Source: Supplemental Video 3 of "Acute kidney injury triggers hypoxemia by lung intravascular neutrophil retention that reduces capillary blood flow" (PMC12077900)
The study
The authors cause sterile acute kidney injury (AKI) in mice by clamping the blood supply of both kidneys for 20 min and then releasing it, and study what immune cells do in the distant lung and how this relates to blood oxygenation.

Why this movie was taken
Other intravital movies in the paper were taken about 2 hours after surgery; this one looks at an earlier time, starting about 5–10 min after reperfusion of the kidneys. It is a two-photon 3D time-lapse of the lung in a living, ventilated Ccr2-gfp/+ mouse. Green: GFP in CCR2+ classical monocytes. Red: neutrophils, labelled by injected fluorescent anti-Ly6G antibody. Purple: blood vessels, labelled by injected quantum dots. Faint blue specks are not explained in the legend. Single view in a 3D box; 40 frames; the printed clock runs from 0:00:00 to 0:12:42 (read as h:mm:ss, so about 20 s per frame). Scale bar 100 µm.

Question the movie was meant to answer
Where are neutrophils and CCR2+ monocytes in the lung very soon after AKI, how does each move, and how are they positioned relative to each other over time?

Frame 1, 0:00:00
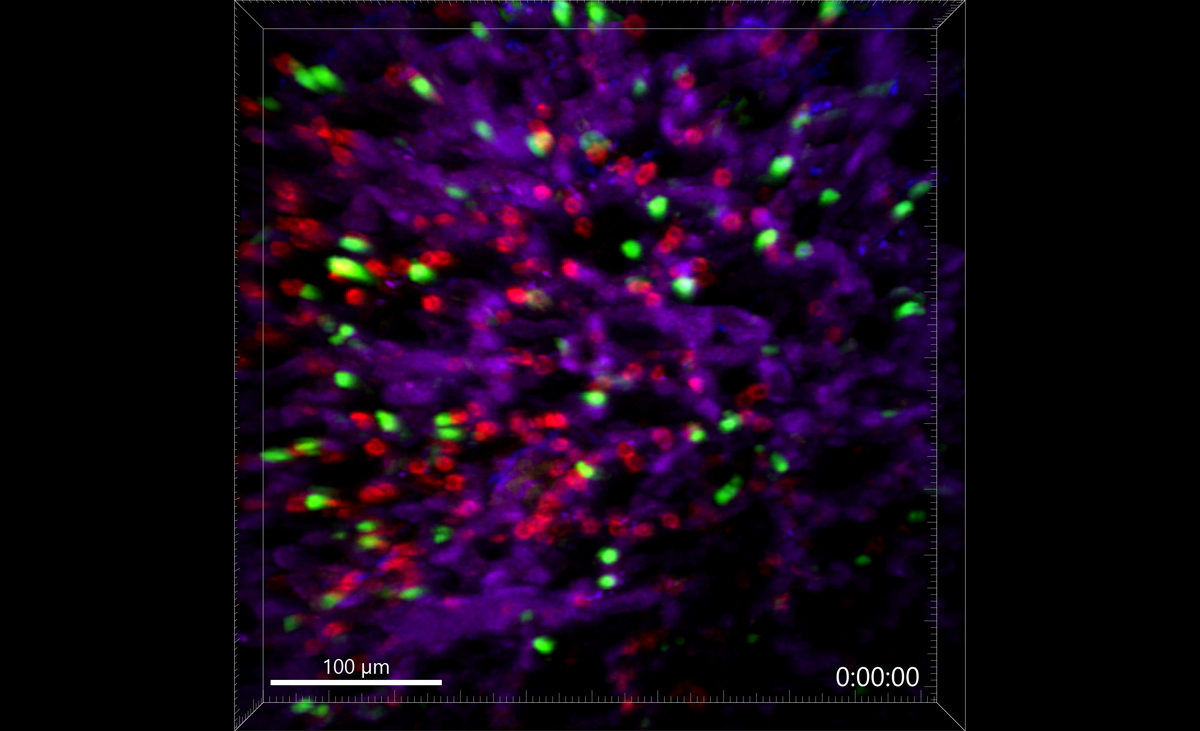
The lung's alveolar capillaries carry blood around air sacs in a dense mesh, and this is where gas exchange happens. Many capillary segments are narrower than a leukocyte, so neutrophils must deform to pass, and even a healthy mouse lung holds a marginated pool of them that adhere, tether or crawl (PMC8089477). CCR2+ classical monocytes, released from bone marrow, also pass through and can lodge here. Sterile kidney injury could change this traffic through mediators carried in the blood; the movie asks how early that happens and whether the two cell types influence each other's position.

Minutes after reperfusion, the lung already holds many of both cells. Quantum dots fill a branching capillary mesh and a few wider vessels, around dark gaps that are probably mostly air spaces. Neutrophils outnumber monocytes roughly two to one and appear as rounded cells, many with a rim of surface Ly6G, whereas GFP fills the monocyte bodies. Neutrophils are denser in one half of the field, singly and in small groups, and several abut monocytes. Some of these contacts may only be cells overlapping in depth. Most cells lie along or near perfused vessels, consistent with intravascular retention, but one frame cannot show whether they are arrested, crawling or passing through, nor whether their number exceeds the normal pool.

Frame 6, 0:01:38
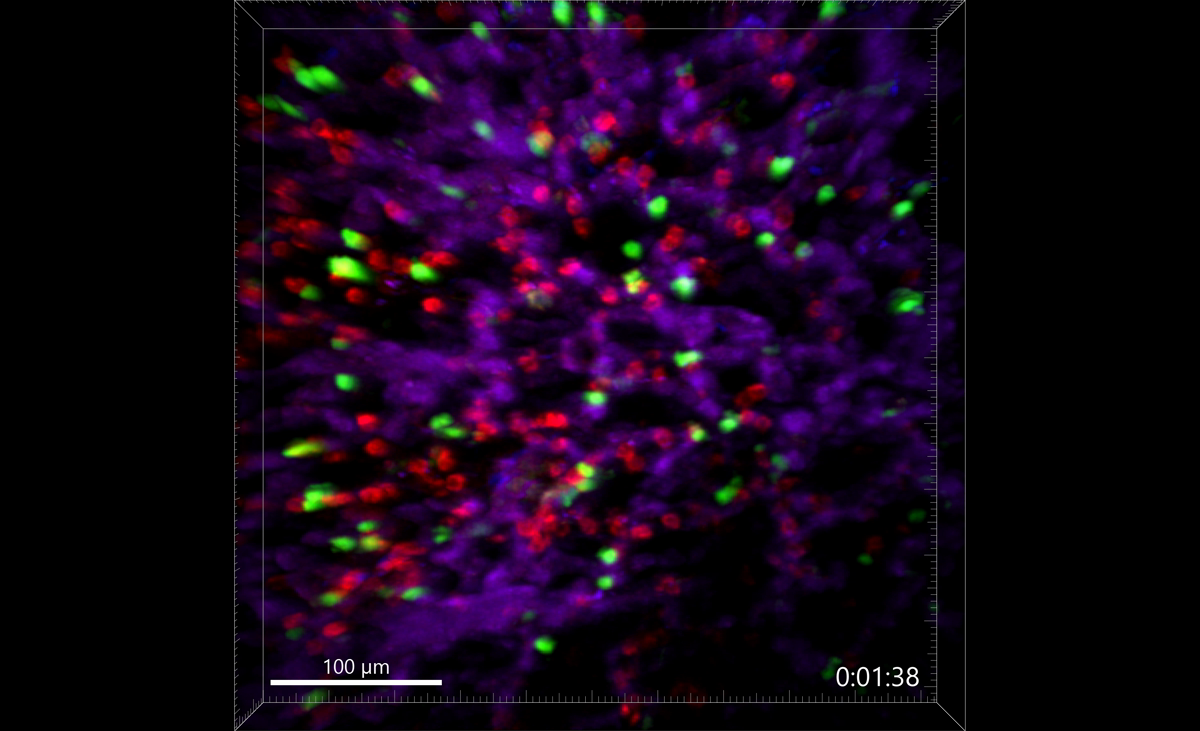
Over these 98 seconds the lung capillaries hold most leukocytes in place while a smaller set of both cell types comes and goes, so the single-frame question of arrest versus passage gets a mixed answer. Most neutrophils, including the dense groups, keep their positions, which fits adhesion or mechanical trapping in narrow segments. Others lodge or leave between one time point and the next, arrivals and departures roughly balancing, so there is no clear sign of mass recruitment.

CCR2+ monocytes behave much the same: about two thirds keep their sites throughout, and roughly one in ten sits at a new site at each time point. Two in the neutrophil-rich half leave their sites within the first 20 seconds; GFP turns up about 30 µm from one of them, then goes too. Such jumps suggest release into flow and brief lodging downstream, rather than slow crawling, though movement out of the imaged depth is possible. One late arrival lies against a neutrophil group and then looks elongated, perhaps squeezing along a capillary. A neighbouring monocyte pair shifts only slightly, more like local crawling. Whether neutrophils stop monocytes, or both simply lodge in the same narrow segments, remains open.

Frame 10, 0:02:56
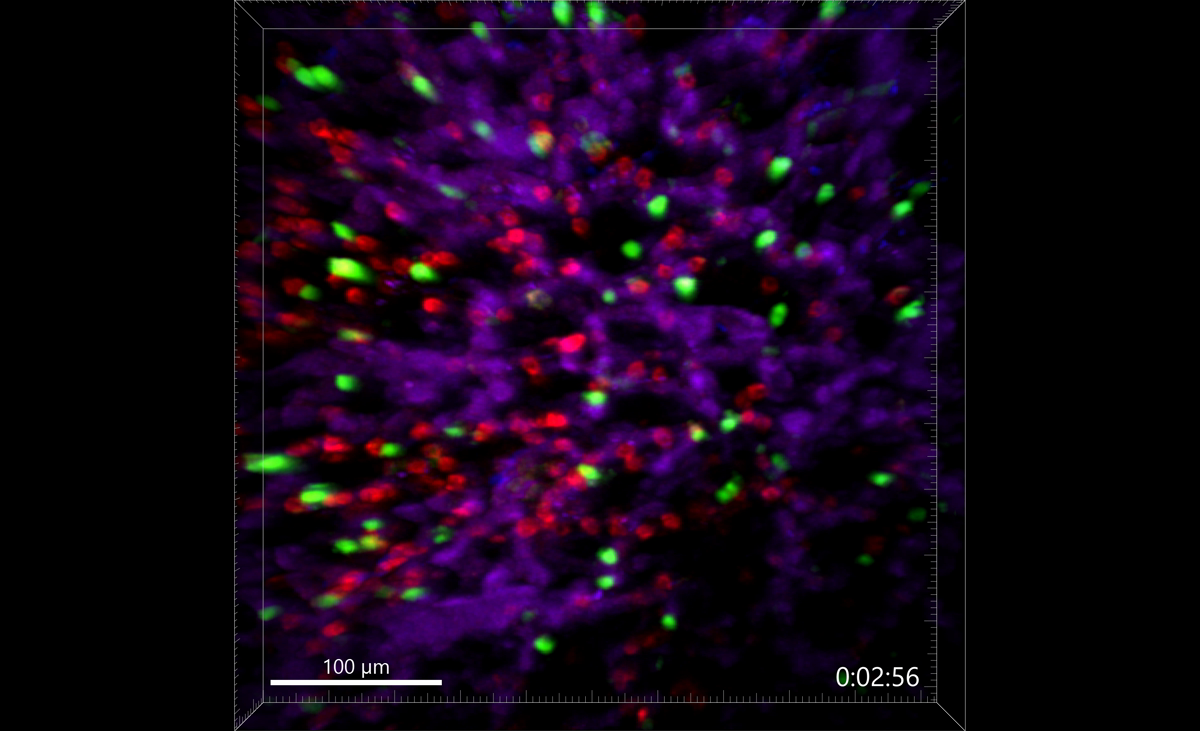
Individual CCR2+ monocytes are now caught travelling between holding sites, although most monocytes, like most neutrophils, stay put, so neither type is clearly the more mobile. The pair that had only shifted slightly comes apart. One member stays nearly in place; the other stretches and covers roughly 30 µm within about a minute, then rounds up and stops beside a neutrophil. Its visible intermediate positions support movement along a capillary, probably crawling helped by flow, since 30 µm in a minute is fast for unaided crawling.

The elongated monocyte that lay against a neutrophil group draws itself about 17 µm from where it first lodged and tucks against a settled monocyte with a neutrophil beside it. There its GFP stays in place but halves by 0:02:56. It left one neutrophil neighbourhood only to lodge in another, so proximity did not fix it in place. Other monocytes vanish within 20 seconds or lodge at new sites, some with no neutrophil visibly beside them; one of these, arriving at 0:02:17, then holds. Neutrophils can therefore be a stopping place, but they are not required for arrest.

Neutrophils turn over too: a few appear or leave and one dense group loosens, without clear net accumulation.

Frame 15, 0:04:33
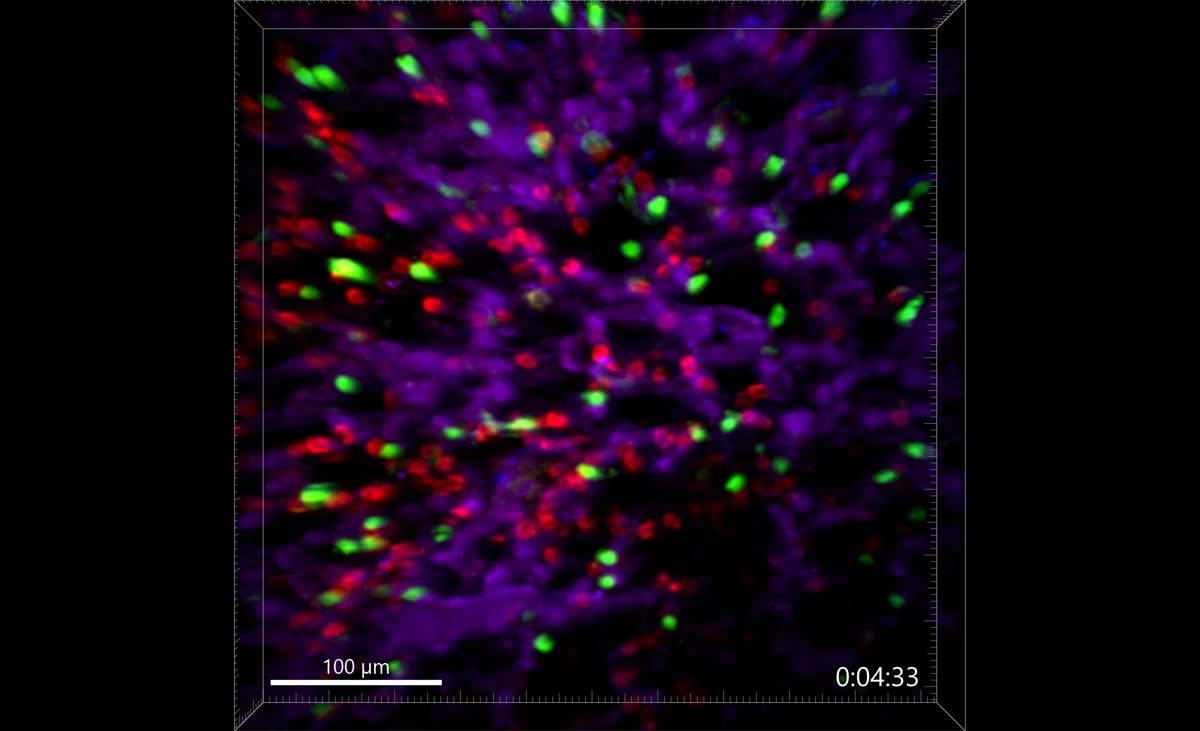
One lung capillary segment lined with stationary neutrophils now takes monocyte traffic repeatedly. GFP appears briefly among these neutrophils at about 0:03:35 and is gone 20 s later. At 0:04:33 a monocyte is drawn out over roughly 30 µm along the row, ending against a bright neutrophil. It is probably squeezing through a narrow or partly occupied lumen, although movement during scanning could exaggerate its length. The neutrophils might slow it by adhesion or simply by obstruction.

Other monocytes let go or move locally. A large one at the edge of the neutrophil-rich area, held for about a minute, disappears between 0:03:35 and 0:03:54. Another, settled since the start, advances about 13 µm along its vessel between 0:02:56 and 0:04:14, into the stretch that a neutrophil just ahead of it has vacated, then stops. That order suggests the neutrophil had been in its way, and the speed is consistent with crawling.

Neutrophils hop too. A bright cluster leaves its site as a neutrophil appears about 14 µm away along a vessel, and others lodge for only one or two time points. Most remain put, so exchange rather than clear net accumulation still fits best.

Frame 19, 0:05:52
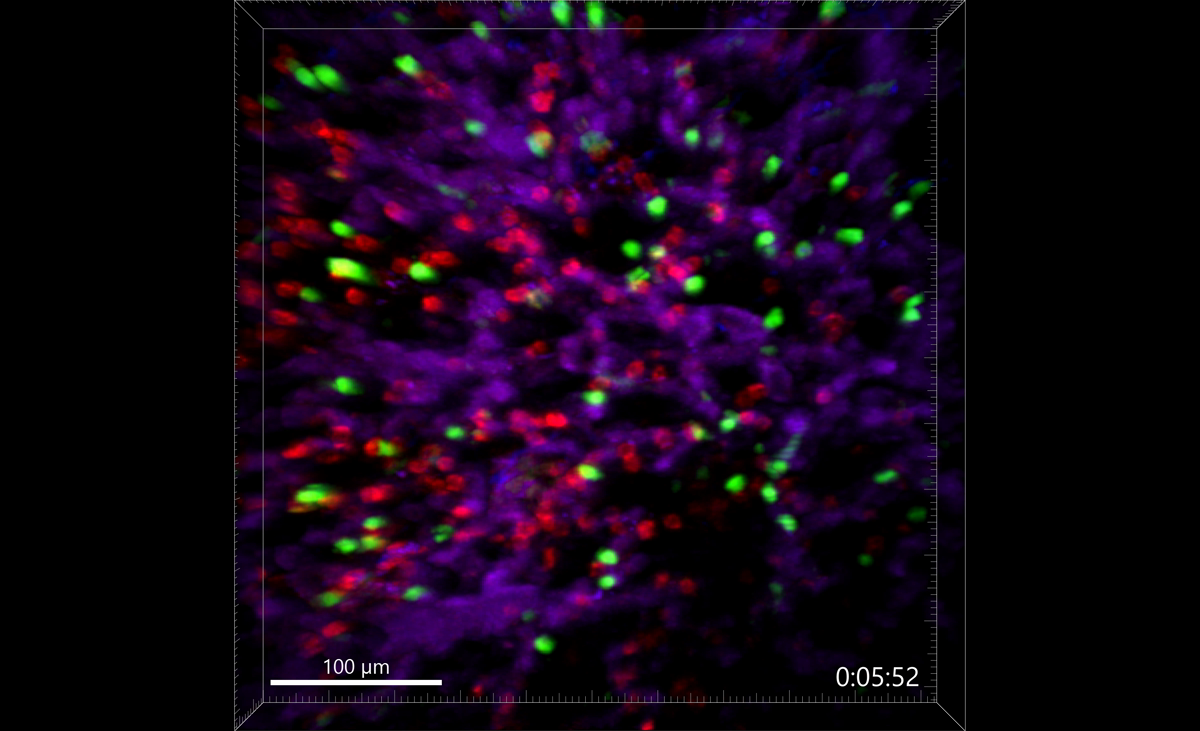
The capillary row lined with neutrophils acts as a temporary trap for monocytes. The cell stretched along it at 0:04:33 is compact against the bright neutrophil at 0:04:53 and 0:05:13. At 0:05:32 GFP is drawn out from that spot along a side path for roughly 20 µm, and by 0:05:52 it is gone while the neutrophil stays. The monocyte therefore probably slipped past the obstruction rather than being swept straight off. A hold of about a minute fits weak adhesion or partial obstruction better than a stable bond.

Elsewhere, a monocyte arrives beside a neutrophil at 0:04:53 and remains for the rest of the interval. By 0:05:52 further GFP signal appears in that neutrophil-rich group, so some neutrophil-associated sites retain monocytes longer. Other monocytes lodge without an obvious neutrophil neighbour: one near the far edge from 0:05:13, and at least two in the neutrophil-poor region by 0:05:52. One streak there probably records a cell moving during the scan.

Neutrophils also collect locally: one lodges above a mixed pair at 0:05:13 and a second joins it by 0:05:52, perhaps queuing in one vessel. Others depart, so overall exchange continues.

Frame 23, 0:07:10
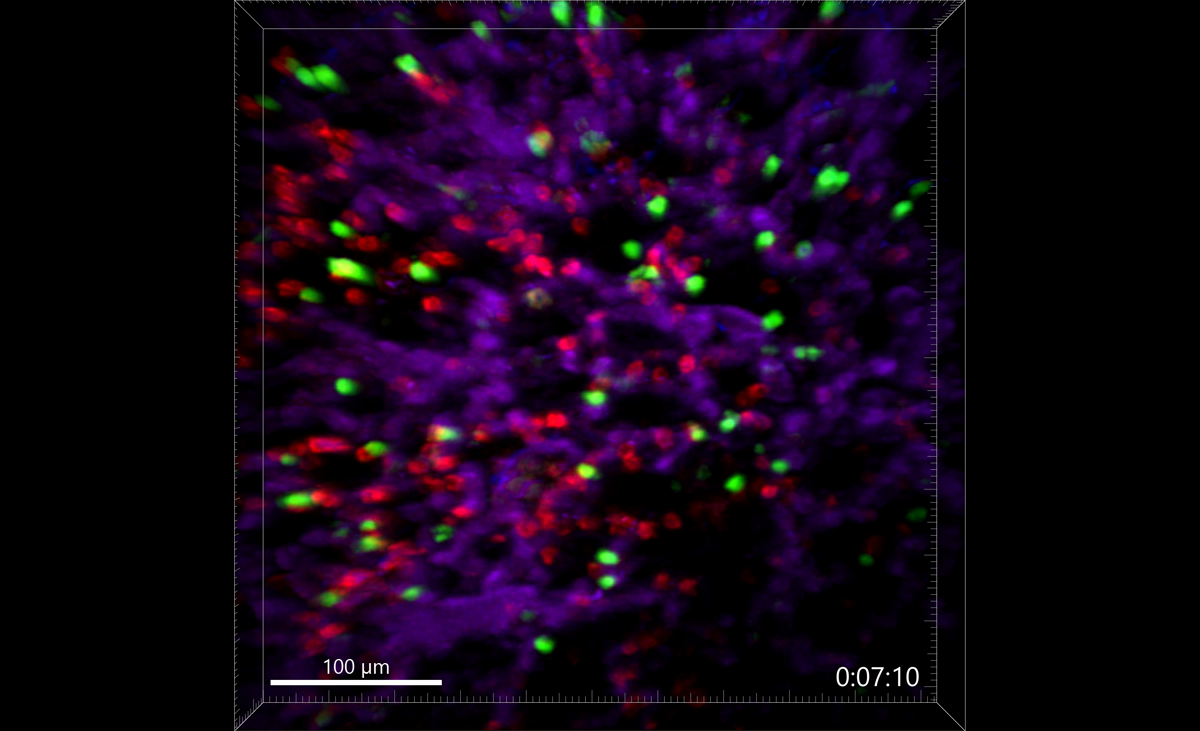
A held CCR2+ monocyte now gathers neutrophils behind it, the clearest ordered arrangement so far. The monocyte that advanced and stopped near the upper edge stays still while loose neutrophils come and go in the vessel behind it. At 0:06:31 two bright ones lie close by, and by 0:06:50 a neutrophil is drawn out against the monocyte, with others behind it, in a short chain that persists at 0:07:10. The monocyte was there first, so it may be plugging the vessel or attracting the neutrophils; the movie cannot separate these.

Elsewhere one capillary site changes hands. In the neutrophil-poor region, two monocytes seen only at 0:05:52 are gone by 0:06:11; by 0:06:31 a neutrophil sits where one had been, and it holds. This favours a narrow or adhesive stretch that catches either cell, with no neutrophil needed first.

In the neutrophil-rich half, a monocyte appears beside a settled one at 0:06:11, lies about 17 µm away by 0:06:31, holds another 20 s, then leaves. Another that shifts only about 7 µm gains neutrophil overlap by 0:07:10. Monocytes also gather together: GFP enlarges at one site by 0:06:50, probably a second cell joining, with no obvious neutrophil between them. A long-settled monocyte at the far edge departs, so exchange still outweighs clear accumulation.

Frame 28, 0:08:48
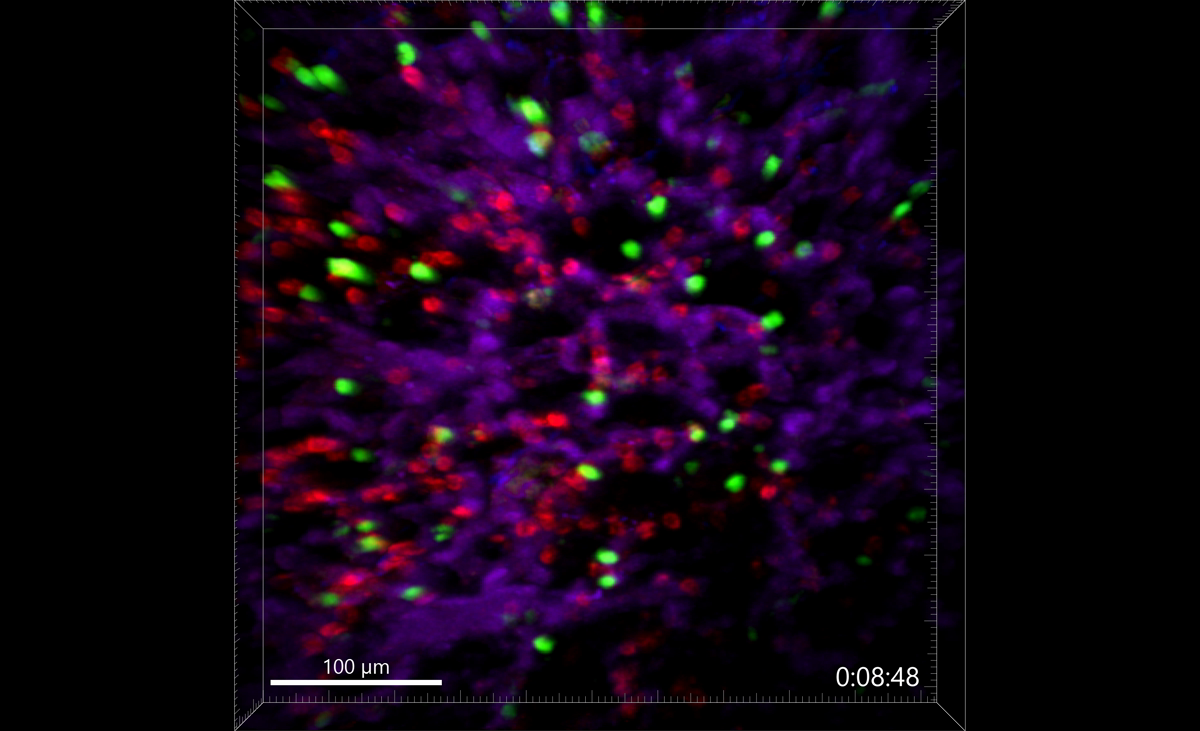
Neutrophils keep moving up to settled CCR2+ monocytes, strengthening the case that contact can start from the neutrophil side. The chain behind the held monocyte near the upper edge is longest at 0:07:29, about 25 µm of packed Ly6G signal. By 0:08:48 the monocyte has moved several micrometres forward and the lead neutrophil has moved up with it, still touching. The pair behaves like a short train in one lumen, though pushing, adhesion and chemotaxis would look alike here.

Another neutrophil holds until about 0:07:49, then stretches, rounds a capillary bend and by 0:08:48 lies roughly 20 µm away, toward a monocyte that never moved. Those steps suggest crawling or squeezing, though a second neutrophil nearby makes its identity uncertain.

Neighbours still do not guarantee retention. The monocyte within the central neutrophil group leaves by 0:07:29, while GFP streaks along a capillary at 0:07:49, probably a cell carried by flow. A monocyte arriving beside a long-held mixed cell at 0:08:09, however, stays.

The enlarged monocyte cluster in the neutrophil-poor region overlaps neutrophil signal only at 0:08:09 and is gone by 0:08:48, probably released into flow. Exchange continues without clear net accumulation.

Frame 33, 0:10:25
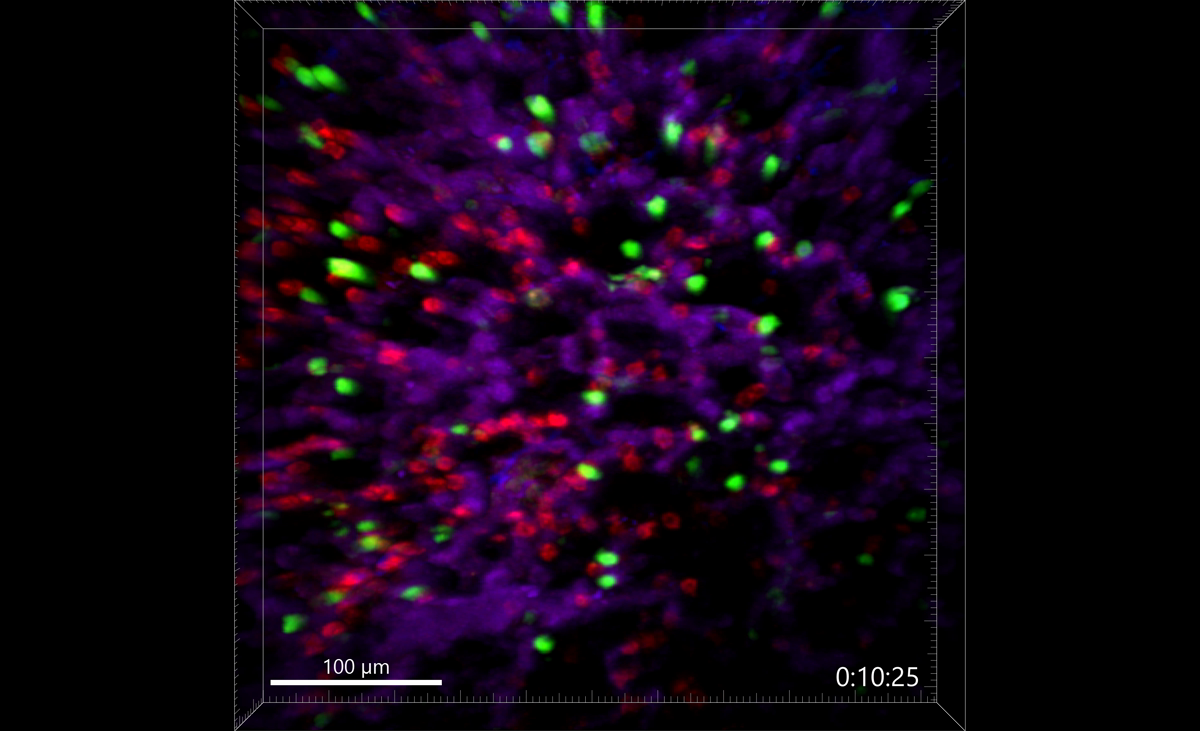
The short train of monocyte and neutrophils comes to an end: the CCR2+ monocyte and its lead neutrophil are both gone by 0:09:07, leaving only scattered Ly6G signal. Losing both between two time points fits a plug that let go, though the 20 s gap hides whether they travelled together. By contrast, a central monocyte stays as the neutrophil column above it thins.

Monocyte traffic meanwhile picks up briefly in the neutrophil-rich half, and the same neighbourhood treats individual cells differently. By 0:09:27 two more monocytes lodge among neutrophils there: one is gone by 0:09:46, while the other holds through 0:10:06 and then leaves. A third, already resident, creeps about 10 µm along the vessel toward a neutrophil row over a minute or so, consistent with crawling. That row becomes more continuous, probably as neutrophils lodge in its gaps.

New mixed sites form: neutrophils gather in the upper neutrophil-poor region by 0:09:46, and a bright monocyte holds beside them from 0:10:06. Near the far edge, monocytes about 25 µm apart give way to one larger GFP signal by 0:10:25, perhaps joining, with no obvious neutrophil between them. Turnover still outweighs clear net accumulation.

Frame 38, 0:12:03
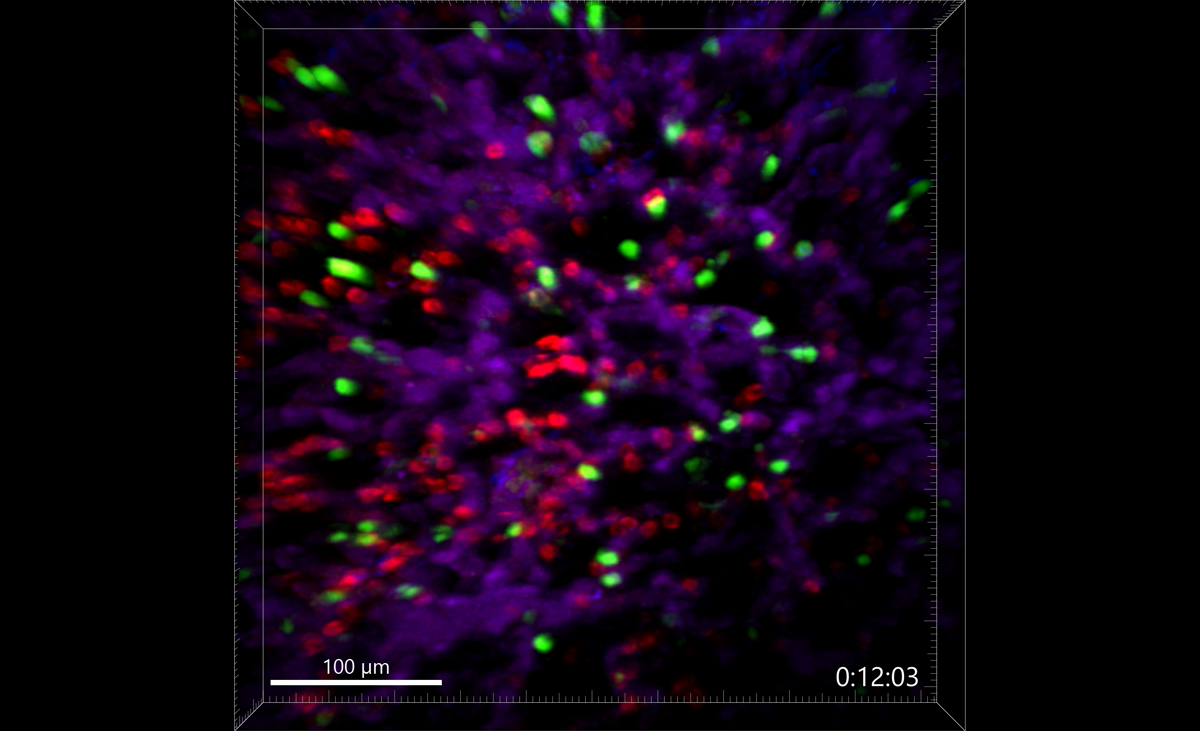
Neutrophils now build a new cluster in a lung capillary with no CCR2+ monocyte visibly inside it, so they can gather without one. The site is empty at 0:10:45 and holds one compact neutrophil at 0:11:04. Neutrophil signal is stretched along it by 0:11:24, a second cell lies below by 0:11:43, and about three are packed there by 0:12:03, probably queuing behind the first or adhering to it. The neutrophil row roughly 30 µm away keeps its signal, so the cluster probably drew on cells arriving from elsewhere.

Contact also starts from the neutrophil side: one arrives against a long-settled monocyte between 0:11:43 and 0:12:03. Conversely, a monocyte lodges among neutrophils by 0:11:24, shifts about 13 µm, then largely holds. The resident monocyte that had crept toward the neutrophil row is lost by 0:12:03, even though the row remains, so a standing row does not secure its neighbour.

Monocytes keep passing through nearby capillaries as brief spots or streaks. The enlarged GFP signal near the far edge shifts about 12 µm by 0:10:45 and is gone at 0:11:04, when a neutrophil occupies that spot for a single time point. Local clustering is clear, but tissue-wide accumulation is not.

